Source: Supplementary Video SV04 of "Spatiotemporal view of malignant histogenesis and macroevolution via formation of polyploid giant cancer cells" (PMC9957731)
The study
The authors grow organoids from patient-derived high-grade serous carcinoma and use long-term time-lapse imaging to follow membranes, nuclei, spindles and cell cycle in polyploid giant cancer cells (PGCCs), which are cancer cells with enlarged genome content and one or more nuclei.

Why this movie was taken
It follows cell cycle state in living cells of the organoid line MDA-HGSC-2414 carrying the FUCCI reporter. CDT1-mKO2 (red) marks G1; GEMININ-mAG (green) marks S/G2/M; yellow marks the G1-to-S transition; colourless means late M or G0. No drug treatment is mentioned. Three panels are fluorescence: diploid reference (top left), PGCC-1 (top right) and PGCC-2 (bottom left). Red arrowheads point to the two PGCCs; other cells share the fields. The bottom right panel is a timeline chart added by the authors, not an image of cells. The printed clock (h:min:s) runs from 0:00:00 to 148:00:00. Scale bar 50 µm.

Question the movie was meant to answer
How do reporter colour and the number, size and shape of nuclei change over time in each PGCC, and how does this compare with the diploid reference cells?

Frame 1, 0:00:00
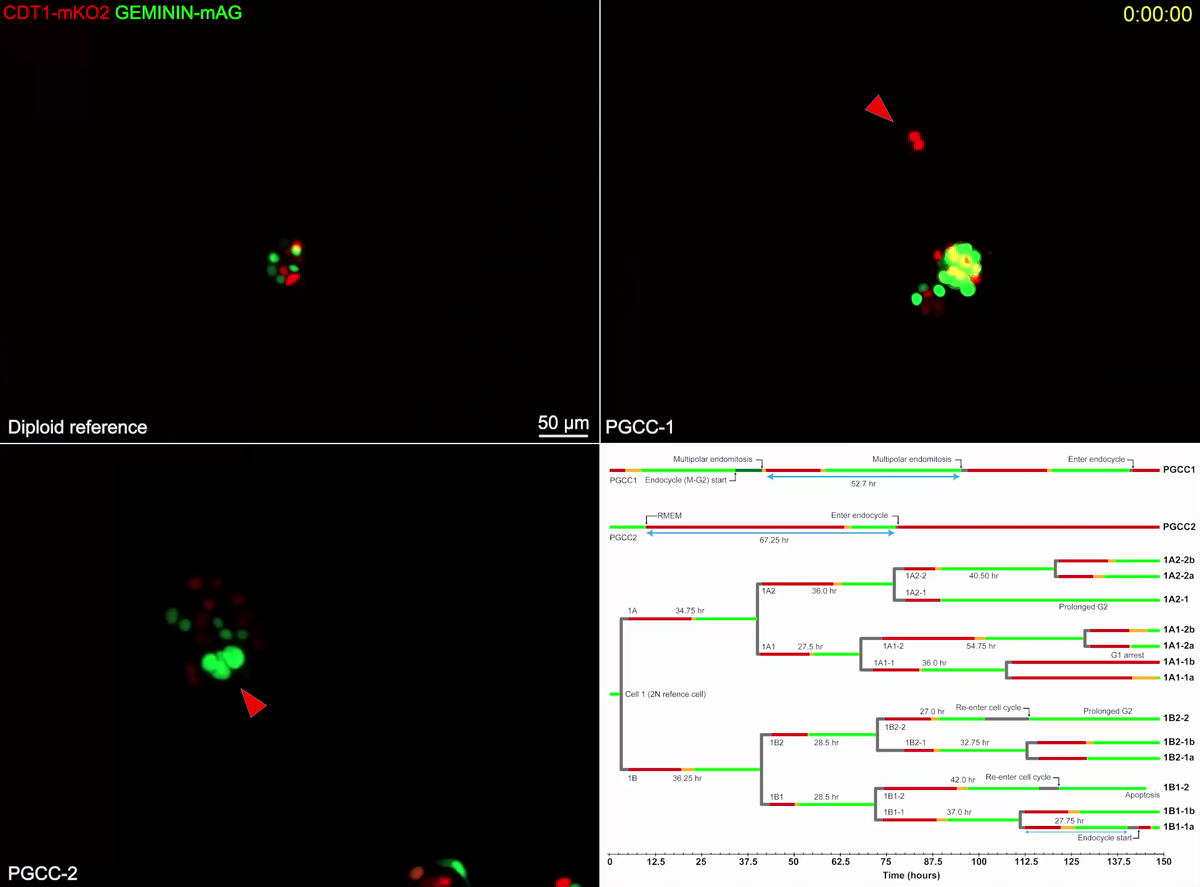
These high-grade serous carcinoma organoids report their cell cycle state through protein destruction. CDT1-mKO2 builds up in G1 and is destroyed as S phase proceeds, while GEMININ-mAG builds up from S phase until APC/C destroys it late in mitosis and through G1. In a normal cycle each round of replication ends in two daughters. A PGCC can uncouple these steps: if geminin falls and CDT1 returns without cell division, the genome stays in one cell, as in an endocycle (mitosis skipped) or endomitosis (mitosis begun but not completed by division). The movie tests which route each PGCC takes, against a dividing diploid lineage.

At the start, the diploid organoid is cycling asynchronously, with small nuclei in G1, in S/G2/M and apparently at the G1-to-S transition. PGCC-1 is in G1: its two touching nuclei both carry CDT1-mKO2, which fits two nuclei sharing one cytoplasm, although without a membrane marker a pair of daughter cells would look similar. They are only about 12 µm each, so size alone does not mark this cell as giant. PGCC-2 is in S/G2/M, with a cluster of GEMININ-mAG-rich nuclei or lobes clearly larger than neighbouring nuclei, probably reflecting extra DNA, though their brightness may exaggerate their size.

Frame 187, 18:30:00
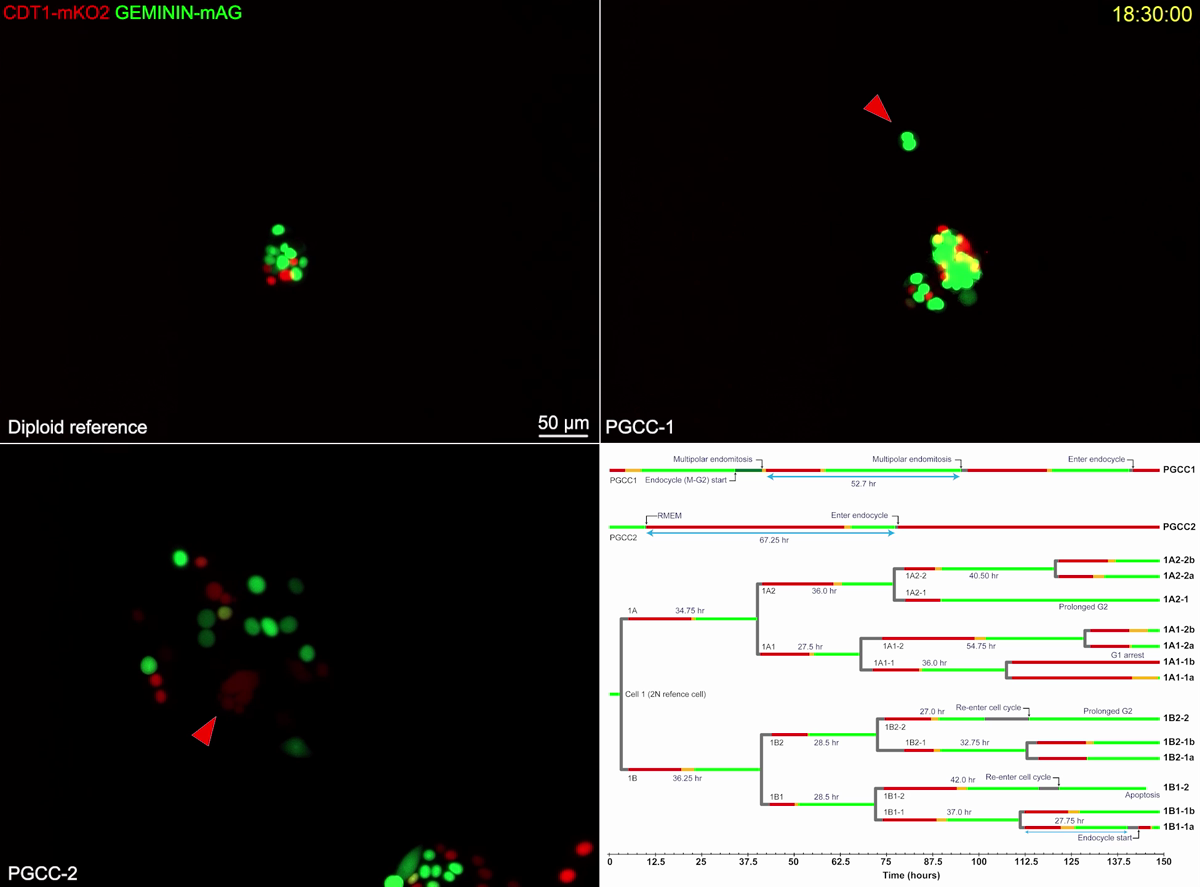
PGCC-2 enters mitosis but returns to G1 without visibly dividing, which fits endomitosis. Its nuclei hold GEMININ-mAG until 8:00; by 8:15 the reporter floods a broad, angular area, probably the whole cell, as expected when nuclear envelopes break down. The cell shortens by 9:00, as in mitotic rounding, and the signal is gone by about 9:45, consistent with APC/C destroying geminin. CDT1-mKO2 is just detectable by 12:00 and strengthens by 18:30 in one mass about 46 µm long: a large body with a few small round ones at one end, but no separated daughters. Most chromosomes have probably been re-enclosed together, with a minority in smaller nuclei. Renewed CDT1 argues against cell rupture. The authors' chart marks "RMEM" near this time, but no spindle is labelled here.

PGCC-1 enters S phase: both nuclei gain geminin from about 3:00 and lose CDT1 between 10:30 and 12:15. A faint geminin haze then surrounds the pair together, which, with their synchrony, favours one shared cytoplasm, though touching sister cells remain possible. The diploid organoid gains small nuclei, many now in S/G2/M, consistent with ordinary division.

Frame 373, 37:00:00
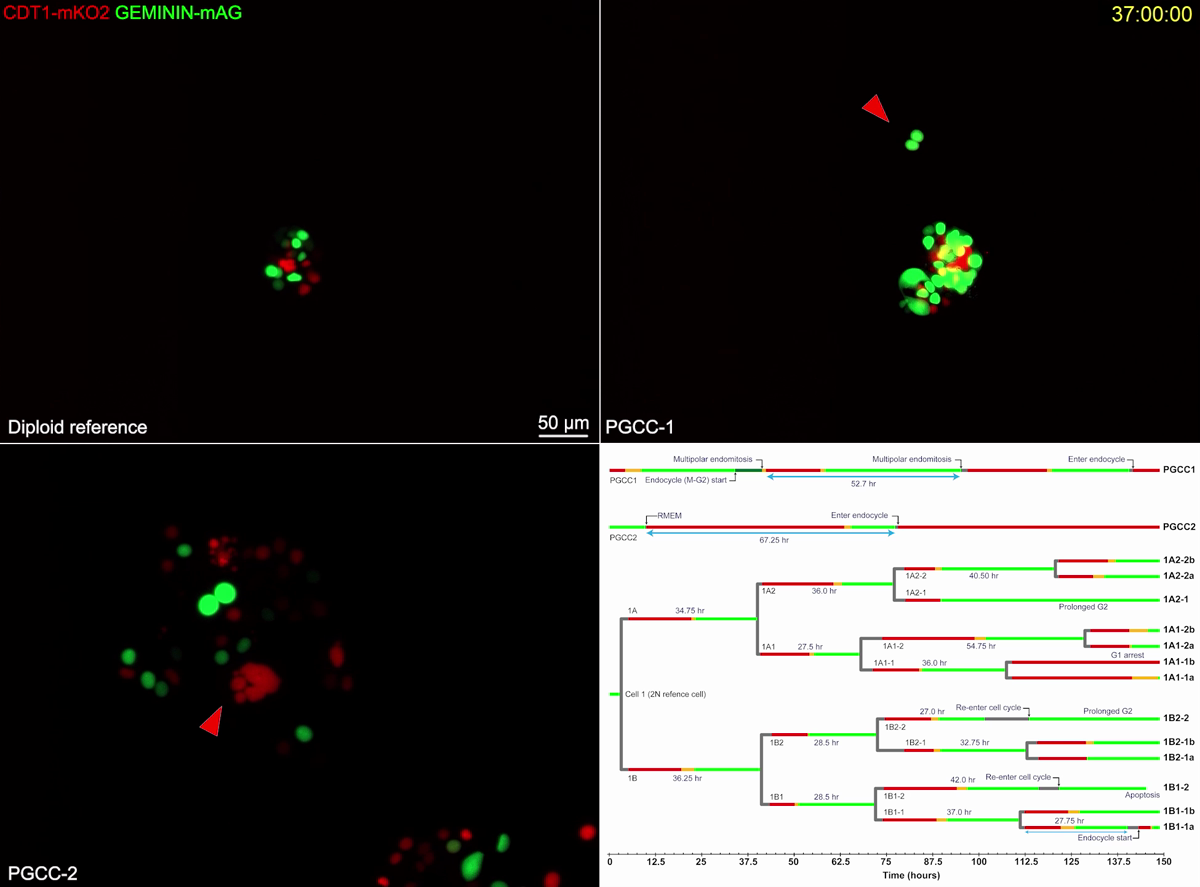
PGCC-1 loses most of its geminin, regains a trace of CDT1-mKO2 and then rebuilds geminin without dividing. Both nuclei dim together from about 31:00, reach their lowest GEMININ-mAG near 33:45, less than a fifth of the earlier signal, and are bright again by 37:00. As geminin bottoms out, weak CDT1 builds in both nuclei, more than in neighbouring nuclei of similar geminin level. Brief APC/C activity, which destroys geminin and lets CDT1 escape its own degradation, would explain both changes, so the cell probably passed through a short G1-like state. The authors mark "Endocycle (M-G2) start" here. The shared dip favours one cytoplasm, and a rise in one reporter while the other is low argues against a focus shift. DNA re-replication is not shown.

PGCC-2 remains in a long G1. As CDT1 strengthens, its mass resolves into one large lobed nucleus curving around a gap, with two smaller round nuclei beside it, as expected if chromosomes were enclosed in unequal groups after the failed division.

The diploid organoid still mixes G1 and S/G2/M nuclei. In PGCC-2's organoid, a CDT1-positive pair breaks into small fragments by 33:00–34:00, probably apoptosis.

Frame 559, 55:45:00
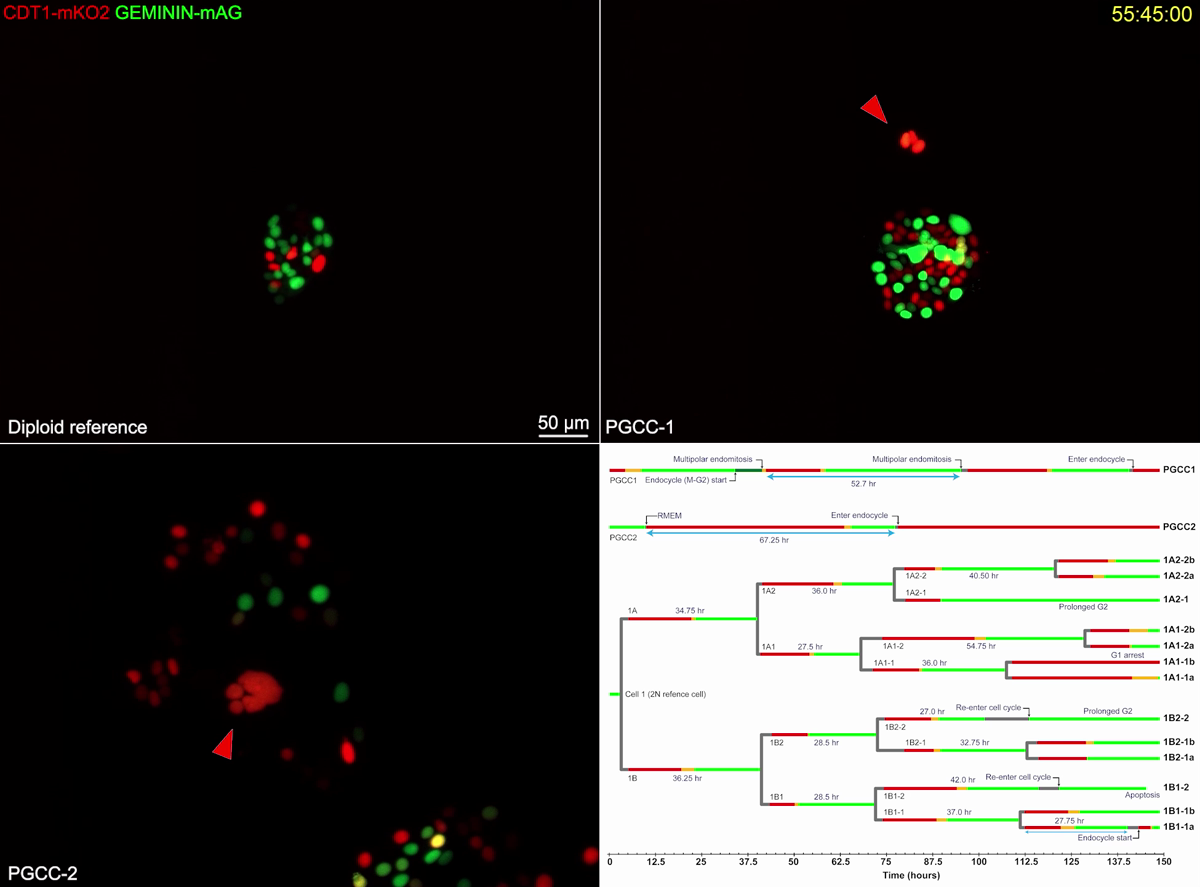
PGCC-1 passes through mitosis in little more than an hour and returns to G1 undivided, with more nuclei than before, which fits endomitosis. Both nuclei are intact at 39:45, but by 40:00 GEMININ-mAG fills one round area about 26 µm across, as expected when nuclear envelopes break down in a rounded mitotic cell. This strongly supports one shared cytoplasm. Geminin is gone by 41:15. By 41:30 CDT1-mKO2 marks two bodies lying apart; by about 42:15 they form three unequal nuclei, which then draw together. The chromosomes were therefore probably pulled into separate groups, and an attempted cytokinesis may have regressed, though no membrane is labelled. A multipolar spindle, which the authors mark near here, could produce the uneven split, but no spindle is visible. Mitosis came only about 6 h after the geminin low point, leaving little time for a full extra S phase.

PGCC-2 stays in G1 with CDT1 still high. Its large lobed nucleus and two round ones become more distinct while the whole group spreads to about 54 µm, so its nuclei import protein and grow without visible S-phase entry.

The diploid organoid gains many small G1 and S/G2/M nuclei, consistent with complete divisions that keep nuclear size stable.

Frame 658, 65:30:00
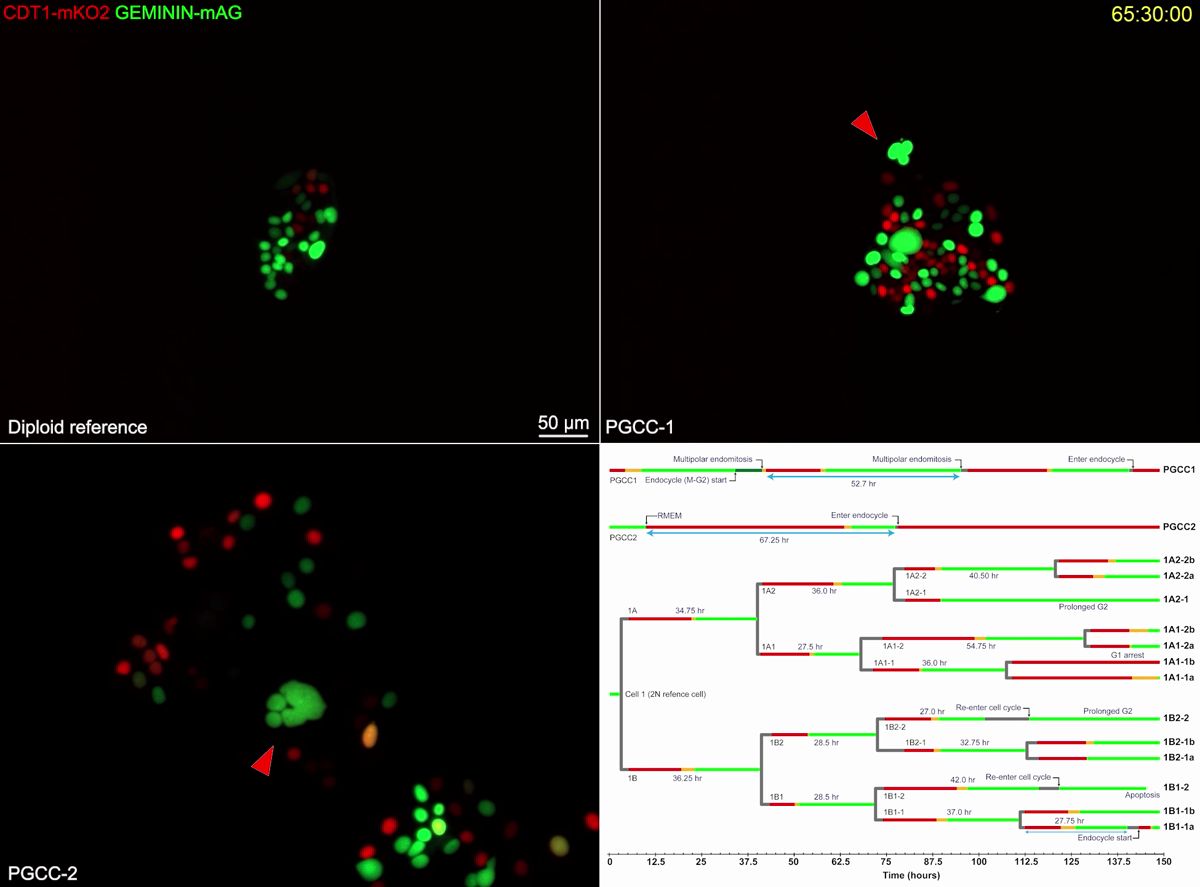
Both PGCCs leave G1 and enter S phase, so neither failed division was terminal. As APC/C-Cdh1 shuts off, GEMININ-mAG accumulates, and CDT1-mKO2 is then lost as its degradation takes over. PGCC-1 carries both reporters at 57:00–59:00 and is geminin-dominated by about 60:00. Its three bodies separate clearly, so they are nuclei rather than lobes, and one is smaller. A tiny reporter-positive body beside them is probably a micronucleus, as expected when chromosomes are missegregated.

PGCC-2 switches more slowly, from about 57:15 to 63:45–65:30, after some 45 h in G1, against roughly 15 h for PGCC-1. Its large curved nucleus and two round ones are clearly separate yet change together, as expected if they share one cytoplasm and its cell cycle regulators. Re-entry therefore requires neither division nor nuclear reunification. The slower switch may reflect a larger cell, but that is a guess. Loss of p53, nearly universal in this cancer type, probably permits re-entry; FUCCI does not measure the DNA made.

The diploid organoid shifts toward S/G2/M, mostly with small nuclei. Beside PGCC-1, a large geminin-filled body is angular at 61:45 and compact by about 64:00, probably a polyploid cell entering mitosis.

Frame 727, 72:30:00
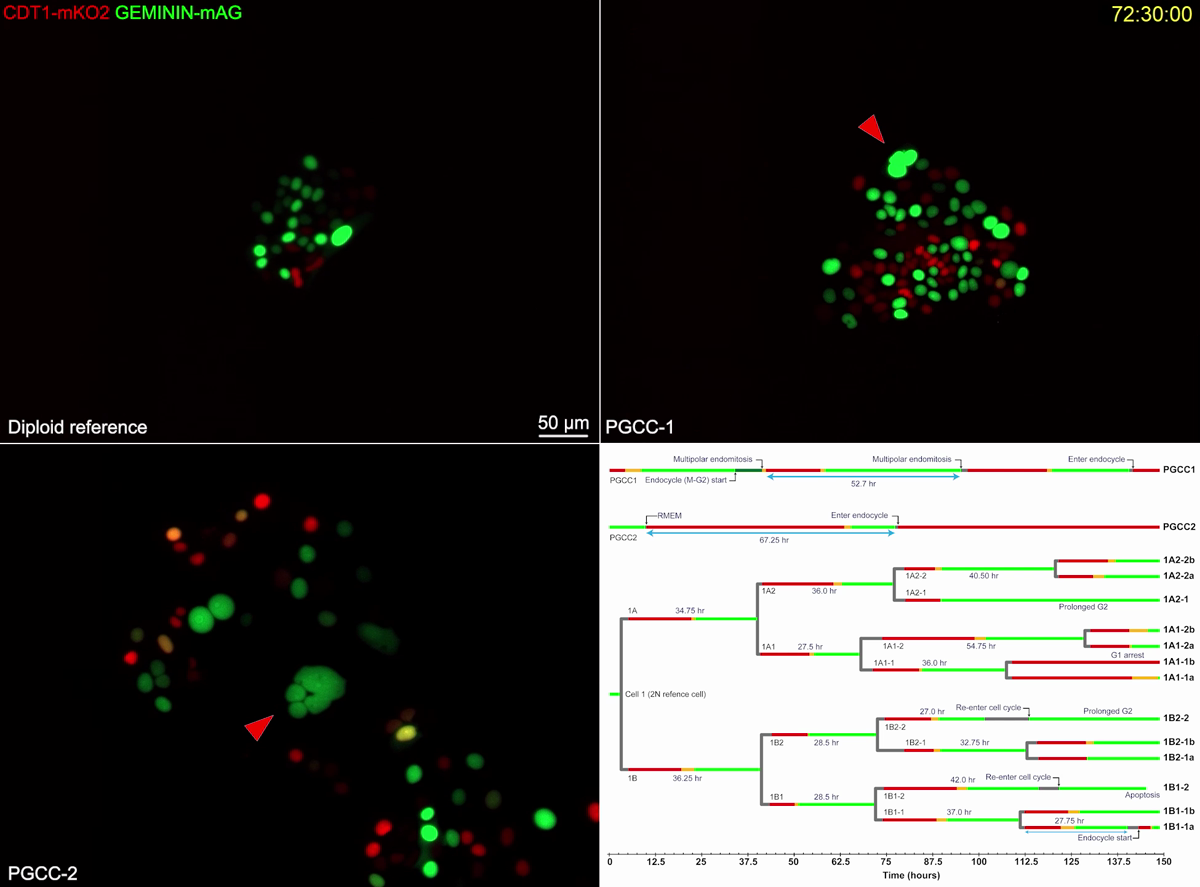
Both PGCCs stay in S/G2/M, keeping APC/C activity low enough for GEMININ-mAG to persist, while their nuclei enlarge. PGCC-1 has held geminin for about 12 h in three rearranging, separate nuclei, with the tiny probable micronucleus still beside them; bright signal exaggerates their growth. PGCC-2's nuclei now cover about 1,900 µm², against about 1,600 µm² before S phase, as DNA replication and import would produce, although flattening could contribute. Its large curved nucleus and two round ones keep their arrangement. Neither cell shows geminin spread through the cytoplasm or returning CDT1, so neither mitosis nor endocycle exit is visible. They are replicating DNA or waiting in G2, which FUCCI cannot separate.

The large geminin-filled body beside PGCC-1 stays rounded until 67:15 and loses its signal within about 15 min while neighbours remain bright. That abrupt loss fits APC/C activation in a large mitotic cell, but its daughters or nuclei are not identifiable. A pair of large geminin-rich nuclei near PGCC-2 persists.

A neighbour of PGCC-2 advances through G1-to-S as geminin gains on CDT1. The diploid organoid remains mostly S/G2/M, with mainly small nuclei; individual divisions are not resolved.

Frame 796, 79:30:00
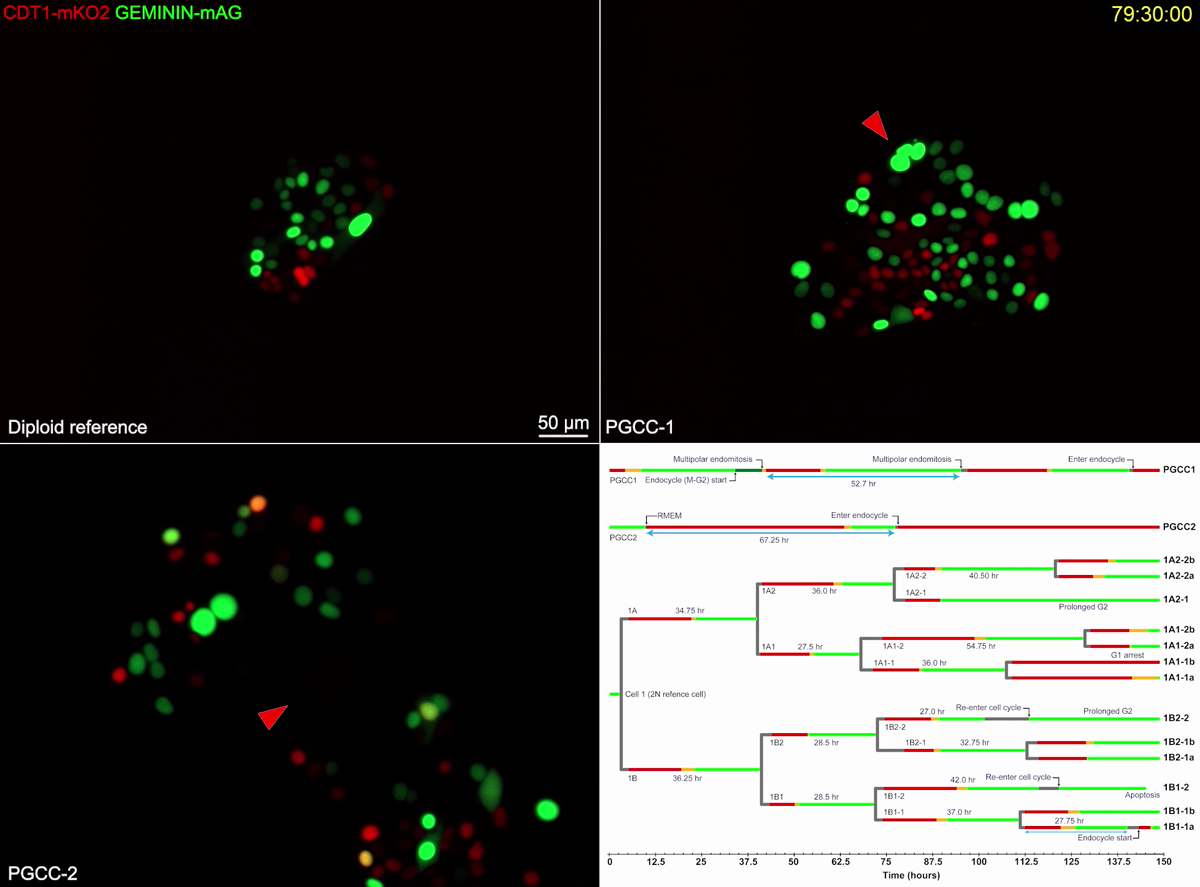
PGCC-2 exits S/G2/M without visible mitosis, which fits an endocycle. Its GEMININ-mAG weakens from about 73:00, is faint at 76:00 and undetectable by 76:30. The large curved nucleus fades slightly ahead of the two round ones, but all keep sharp outlines and the dark gap between them until the end. The signal never spreads through the cell as at its first exit, so APC/C probably cleared geminin while the nuclear envelopes stayed closed. A brief mitosis is unlikely with images every 15 min, but not excluded. Nearby nuclei stay bright, including the large pair, which argues against field-wide dimming. A trace of CDT1-mKO2 returns from about 78:00 across the same broad area, so the cell probably lives and is re-entering G1 after under 2 h without either reporter. The authors mark "Enter endocycle" near this time.

PGCC-1 still holds geminin in three touching nuclei, now for almost 19 h, so the two PGCCs are diverging. Neighbours of PGCC-2 continue from G1 toward S phase, while the diploid organoid keeps mixed phases and mainly small nuclei.

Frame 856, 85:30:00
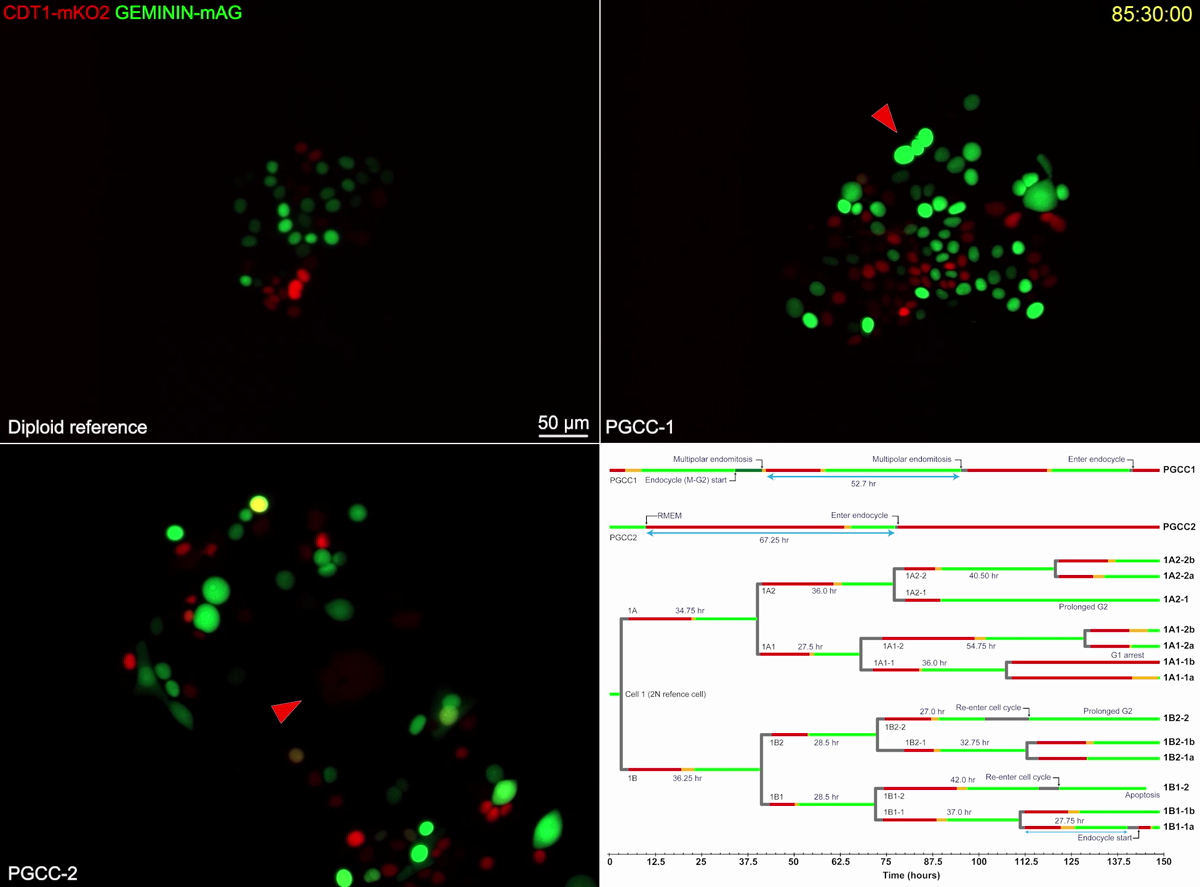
PGCC-2 establishes its new G1 undivided, which supports the endocycle reading and makes death unlikely. The trace of CDT1-mKO2 strengthens several-fold between 79:30 and 85:30 in one broad body about 60 µm across, with a notched outline and no separate daughters. The signal is still too weak to show every nucleus of the earlier group. APC/C clearing geminin also lifts its suppression of CDT1, but the reporter must be newly made, probably explaining the slow rise.

PGCC-1 stays in S/G2/M, now for about 25 h, with geminin still confined to three touching nuclei and therefore no sign of envelope breakdown.

Other cells show what mitotic entry looks like. A large cell at the edge of the diploid organoid releases geminin through its elongated body by 81:30 and loses the signal by 83:15; a smaller cell spreads geminin by about 82:45 and loses it by 84:30. Their daughters are not visible. Beside PGCC-1, a geminin-rich pair gives way to a large spread by 84:30, possibly another binucleate cell in mitosis.

